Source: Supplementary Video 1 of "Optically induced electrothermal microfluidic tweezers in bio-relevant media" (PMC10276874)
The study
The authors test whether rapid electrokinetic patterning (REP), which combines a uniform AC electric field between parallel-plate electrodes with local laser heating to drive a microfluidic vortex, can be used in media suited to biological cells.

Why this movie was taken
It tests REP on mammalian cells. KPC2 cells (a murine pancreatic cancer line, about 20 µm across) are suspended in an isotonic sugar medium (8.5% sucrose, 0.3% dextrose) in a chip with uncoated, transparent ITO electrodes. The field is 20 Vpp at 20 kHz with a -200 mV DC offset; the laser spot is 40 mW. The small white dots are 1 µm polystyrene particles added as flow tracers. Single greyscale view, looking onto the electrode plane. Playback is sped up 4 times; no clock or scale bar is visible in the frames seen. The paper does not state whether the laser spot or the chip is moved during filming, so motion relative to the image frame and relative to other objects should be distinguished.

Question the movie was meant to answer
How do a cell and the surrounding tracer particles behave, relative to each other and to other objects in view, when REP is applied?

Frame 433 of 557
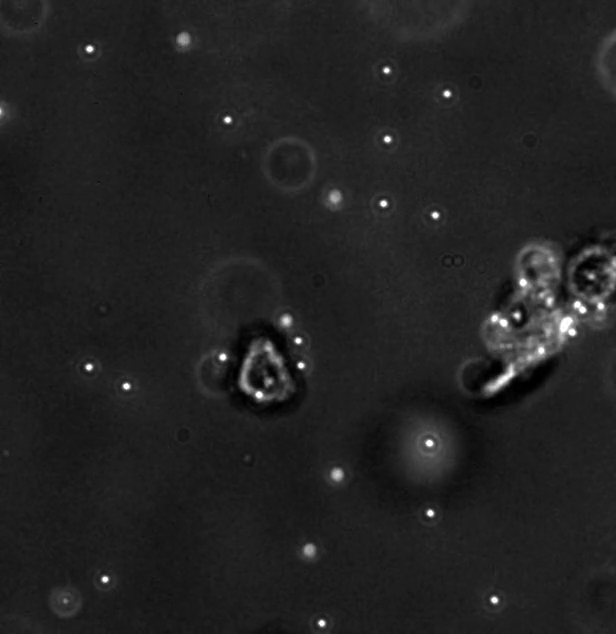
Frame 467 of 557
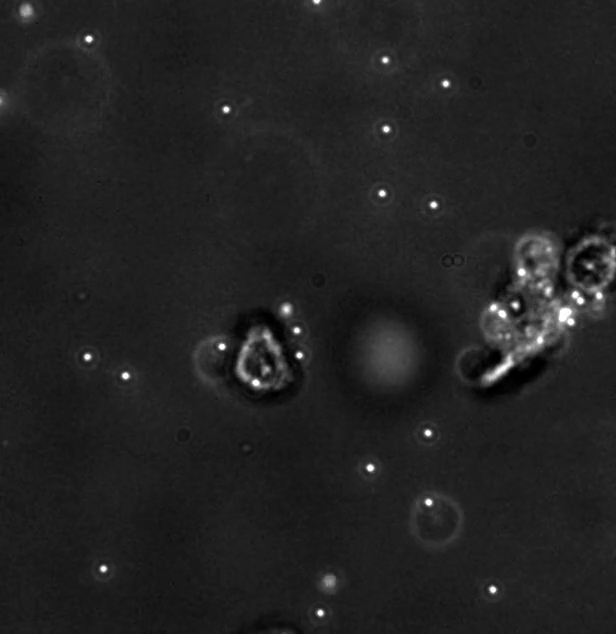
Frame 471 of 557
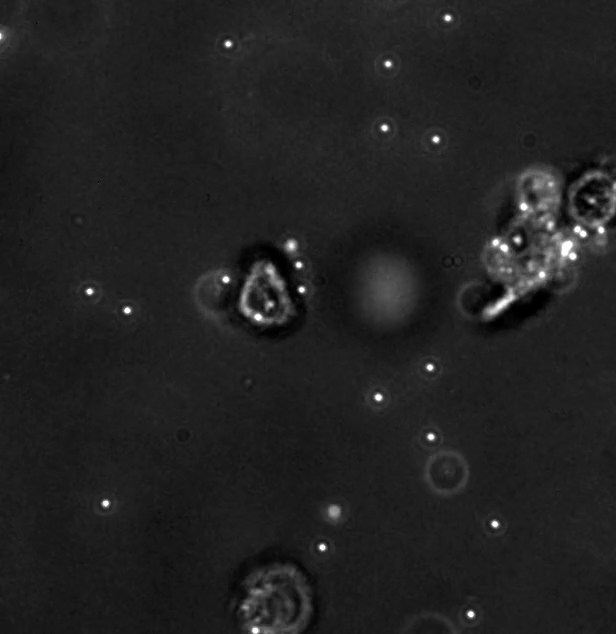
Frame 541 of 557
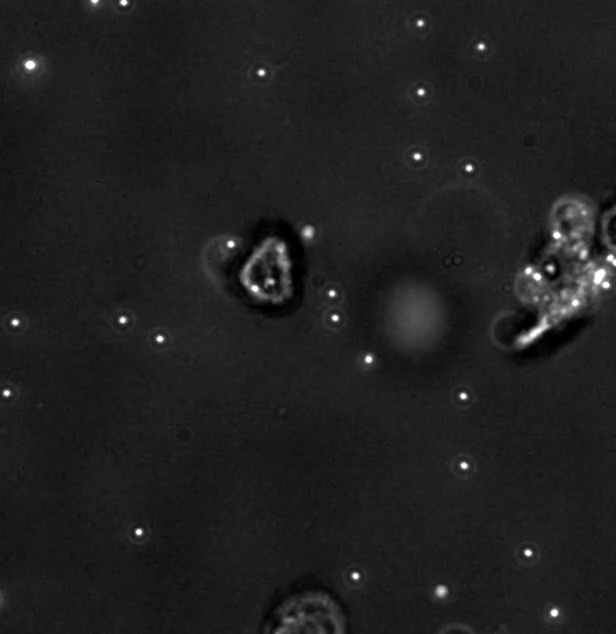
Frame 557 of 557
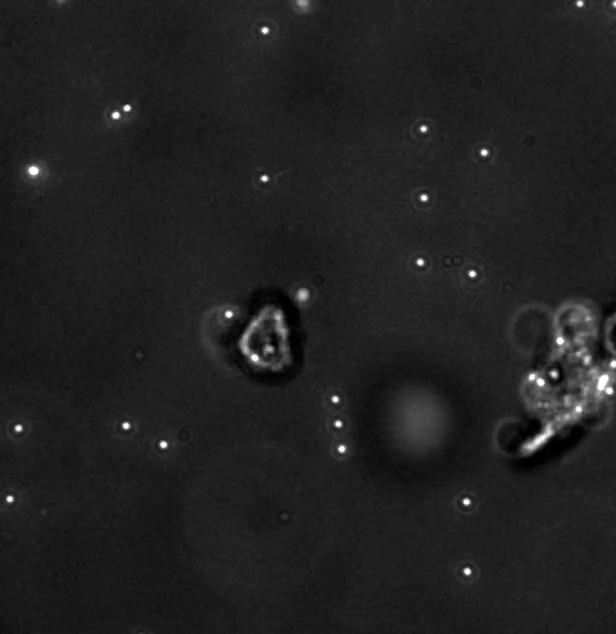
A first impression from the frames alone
The body and a distant tracer stall together and are released together, while the return flow keeps running. Seen: from about frame 471 to 493 the body and this tracer both hold almost fixed positions against the stuck beads. Between 493 and 509 both shift by nearly the same vector. Meanwhile the lower-right ring keeps moving outward, so the vortex has not stopped. The notes explain the body's stall mainly by contact with the bead pair, but a tracer far from that pair pausing and restarting in step suggests a shared cause. Inference: near-electrode drive (electro-osmosis or electrode attraction) may have weakened briefly while bulk circulation continued, or a small chip jerk may have freed two weakly adherent objects. By 525 the body continues while the tracer hesitates, so the coupling is not perfect.

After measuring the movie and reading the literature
Cell and bead restart together, probably by coincidence
In one event, a held cell and a distant bead did start moving within about one frame of each other, but the cell had been held for longer and came free as the chip was nudged, while this bead's speed followed its blur (a sign of height above the electrode), so a shared switch in the driving force is not needed, though it was not directly tested.

The first reader saw a loose cell and a distant 1 µm tracer stop and restart together and suggested a dip in near-electrode drive or a jerk freeing two weakly stuck objects. What cannot be tested comes first: there is no voltage or laser record, no height measurement and no second movie, and this is one event with one cell and one tracer.

The restart is real. After registration to about 25 stuck features (most scatter about 0.2 px), the cell leaves at frame 495.5 and the tracer at 496.5, moving about 23 and 27 px up and left. The stop is not shared: the cell is immobile from about 436, while the tracer drifts 37 px before settling at about 471. After 509 they part. A defocused ring keeps moving outward, so the vortex stayed on.

The cell sat beside a stuck bead pair, about 105 px from the rough trap position during 436-466, without moving. It came free at the end of a 20 px nudge at 485-497. That contact held it and the nudge freed it is inferred; of two stage moves during the hold, only this one was followed by release. Adhesion of this sort is mentioned in the paper in general.

The tracer was not firmly stuck: its jiggle is 2 px against 0.2 px. After 470 its blur and inward speed rise and fall together (0.83 over 470-552, largest circular shift 0.31, stuck beads -0.02), including a second pause at 510-522 when the cell was moving. I read blur as height above a no-slip wall, where flow is slow; that is inference. This explanation is narrow. The same tracer shows no such relation over 430-470 (-0.19), when it was farther out, and only 3 of 21 other tracks exceed their own shift test, or 2 of the 6 that look usable; one is strongly negative. Figure 4 shows inflow fading near 40-50 µm, under other settings, which may explain the early part.

A shared lift remains possible. A second tracer blurs at 496-504 and the cell image softens, but that tracer had been as blurred at 478 and does not move inward. I give this about 6%, and separate causes about 70%.

The paper does not report the episode. The nearest paper opened, PMC6444741, already describes a fixed laser, a moved chip and lagging objects; PMC9786868 describes recirculating drag against electrode trapping. What is left as new is one timing coincidence with probable ordinary causes.

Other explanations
1. Brief shared weakening of near-electrode drive (first reader), about 8%. For: onsets within one frame. Against: the cell's stall began about 35 frames earlier; the tracer pauses again at 510-522 while the cell moves. A drive log would be needed; none exists.
2. Stage nudge freeing or stirring both, about 12%. For: the nudge ends at the double onset. Against: the tracer was not firmly stuck, and stage moves at 466-470 and 504-511 gave no tracer lift.
3. A common upward push at 496-504, about 6%. For: halo of a second near-focus tracer rises 27 to 44 and the cell edge signal falls 3.7 to 3.15. Against: that tracer's halo was 49 at 478, and it moves away, not inward.
4. Tracer turning point in its vortex orbit: outward before 460 and inward after 495 fits, and can coexist with the best reading. Not separable without z.
5. Tracking or registration error: not in this window (stuck scatter 0.2 px). Registration does look unreliable at 338-372, where three beads share a 42 px net shift; that is outside the finding.

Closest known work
PMC6444741 (opened, passages), nearest: REP with the laser fixed and the chip moved on a stage; the object takes an offset set by drag against trap force and falls out above a peak speed. Same: stage-driven offset from a fixed trap. Differs: nanotubes, no contact-held cell, no tracer pauses.
PMC9786868 (opened, passages): toroidal REP vortex, 3-11 µm beads, drag against electrode trapping force. Same: inward near-electrode flow and recirculation. Differs: no stall-restart events, no cells.
PMC10276874 (source, opened): adhesion and circulation in general terms.
Left as new: only the timing coincidence in one event, with no shown mechanism.

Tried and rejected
Height as a general rule for tracer speed: tested on 21 other tracks and not supported as general (3 of 21 above the shift maximum; 2 of 6 usable ones). Radial distance alone for the tracer's restart: rejected, 193-203 px in the stall and 197-203 px at 495-500. First registration run crashed (redone in 9, 13). Nearest-neighbour linking lost the tracer at 499, so seeds were used. Chance overlap has no formal p-value: two tracer lifts in about 80 frames and one cell release within 2 frames gives roughly 10% (estimate). Backward cell matching before 425 has some low scores (minimum 0.11), so the trap centre and the early speed-offset comparison are approximate.

